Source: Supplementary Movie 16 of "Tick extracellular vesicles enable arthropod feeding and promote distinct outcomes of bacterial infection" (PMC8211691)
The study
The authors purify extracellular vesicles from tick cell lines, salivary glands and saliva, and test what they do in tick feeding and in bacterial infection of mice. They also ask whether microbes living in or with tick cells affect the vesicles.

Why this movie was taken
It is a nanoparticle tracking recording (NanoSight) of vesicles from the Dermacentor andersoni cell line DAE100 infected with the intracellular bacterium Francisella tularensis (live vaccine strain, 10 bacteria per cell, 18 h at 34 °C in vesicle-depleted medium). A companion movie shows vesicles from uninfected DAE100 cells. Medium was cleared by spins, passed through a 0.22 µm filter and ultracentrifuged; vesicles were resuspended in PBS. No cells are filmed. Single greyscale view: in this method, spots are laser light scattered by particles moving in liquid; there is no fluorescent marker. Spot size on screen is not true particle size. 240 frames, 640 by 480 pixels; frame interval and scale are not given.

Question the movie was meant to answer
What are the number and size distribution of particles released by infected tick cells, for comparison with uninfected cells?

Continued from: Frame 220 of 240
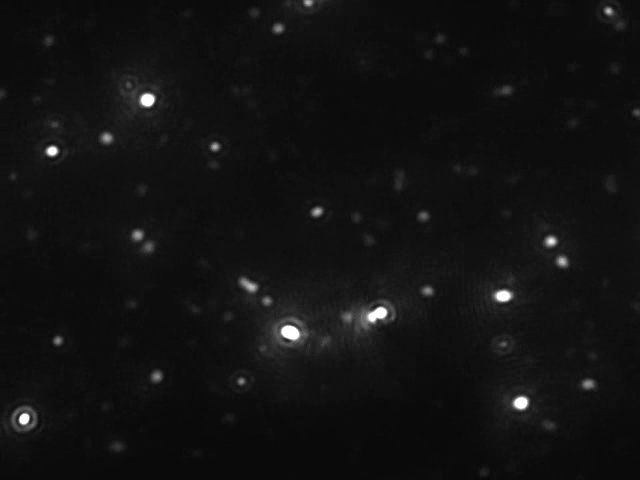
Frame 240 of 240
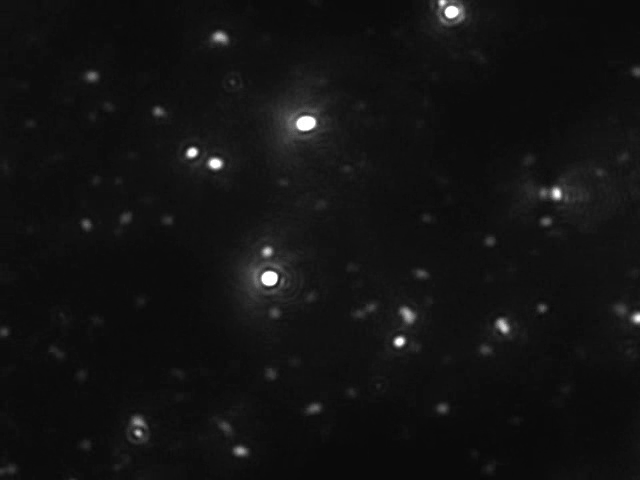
The infected-cell sample ends as a mix of diffusing small particles and a few irregular large bodies. The giant aggregate is still turning: it is a single ringed core at frame 223, flares at 228 and most strongly at 232, each for only a frame or two, then shrinks to a dim lobed spot by 240. Since 201 its random wander about the drift is only about a fifth of a typical particle's, which shows that it really is large and not just bright. A faint trailing particle closes on it by 227, stands clear at 236 and overlaps it again from 238, so the final lobes may be the pair in projection; attachment is not shown.

To the left, one of two faint particles becomes intense by 230 while its partner overlaps it at 233, then emerges above it. Brightening through depth or orientation fits; fusion does not. The touching faint pair near centre also separates by 223.

The upper-edge scatterer finally enters, compact and ringed with a small neighbour, so a second giant is not supported. A faint particle at right develops fanned glare, perhaps another aggregate.

Only drift-corrected tracks pooled across the recording, compared with the uninfected sample, could show an infection effect.

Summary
Infected tick cells had already released these particles before filming; the movie shows them in PBS, where two processes move them. Flow carries nearly all of them the same way, and Brownian motion adds individual scatter, which is the part that reports size. At frame 1, roughly a dozen strong scatterers sit among several dozen faint ones. Drift removes particles downstream and brings in others, so changing counts reflect sampling, not secretion. Several bright bodies flash out of step with their neighbours (frames 12 to 31 and 106 to 121), probably by tumbling or changing depth. A giant scatterer, probably an aggregate, enters at 157 to 161 and flares and contracts repeatedly while drifting, shedding no visible fragments. It quietens at 201, with brief flares at 228 and 232. Most close pairs separate again (184 to 194, 217 to 223). I saw no convincing fusion, budding or rupture.

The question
The movie answers the question partly. It shows that infected DAE100 cultures yield many diffusing particles of uneven scattering strength. Once drift is removed, most bright particles wander about as much as faint ones, so brightness is not a safe guide to size. Only a few are clearly more sluggish: the giant, at about a fifth of the typical diffusion, and the early flasher, at about a third. These are the large tail. Concentration and diameters need frame interval, scale, viewed volume, dilution, cell number and full tracks. Glare from the giant (178 to 187) can hide small vesicles, and clumps would be tracked as single large particles. Scatter does not prove the particles are vesicles. The companion recording of uninfected cells shows about a quarter as many detected particles per frame, but its dilution is unknown, so this does not show that infection raises release.

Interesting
First, a giant scatterer appears despite 0.22 µm filtration (frames 161 to 240). The uninfected companion contains several at least as strong, so infection is not needed to make them. Pelleting may have clumped vesicles; ultracentrifugation is known to aggregate them [PMC6459479]. I am fairly confident it is large and irregular, but unsure of its composition. Compare samples before and after ultracentrifugation, or with gentle resuspension, by electron microscopy.

Second, at least one smaller body flashes repeatedly and diffuses slowly (frames 1 to 31). It could be a tumbling clump or a small Francisella that passed the filter, which would matter if vesicles are given to mice. Asymmetry is likely, bacterial identity only possible. Plate the preparation, run bacterial PCR and stain for Francisella antigen.

Third, the preparation might mix tick vesicles with bacterial outer-membrane vesicles. Francisella is known to release tubular as well as spherical ones [PMC6795709], and tubes would flash as they turn. This is speculation, since scatter cannot separate them. Use density gradients and immunogold for tick vesicle proteins and Francisella LPS, with uninfected medium and cell-free bacterial cultures as controls.

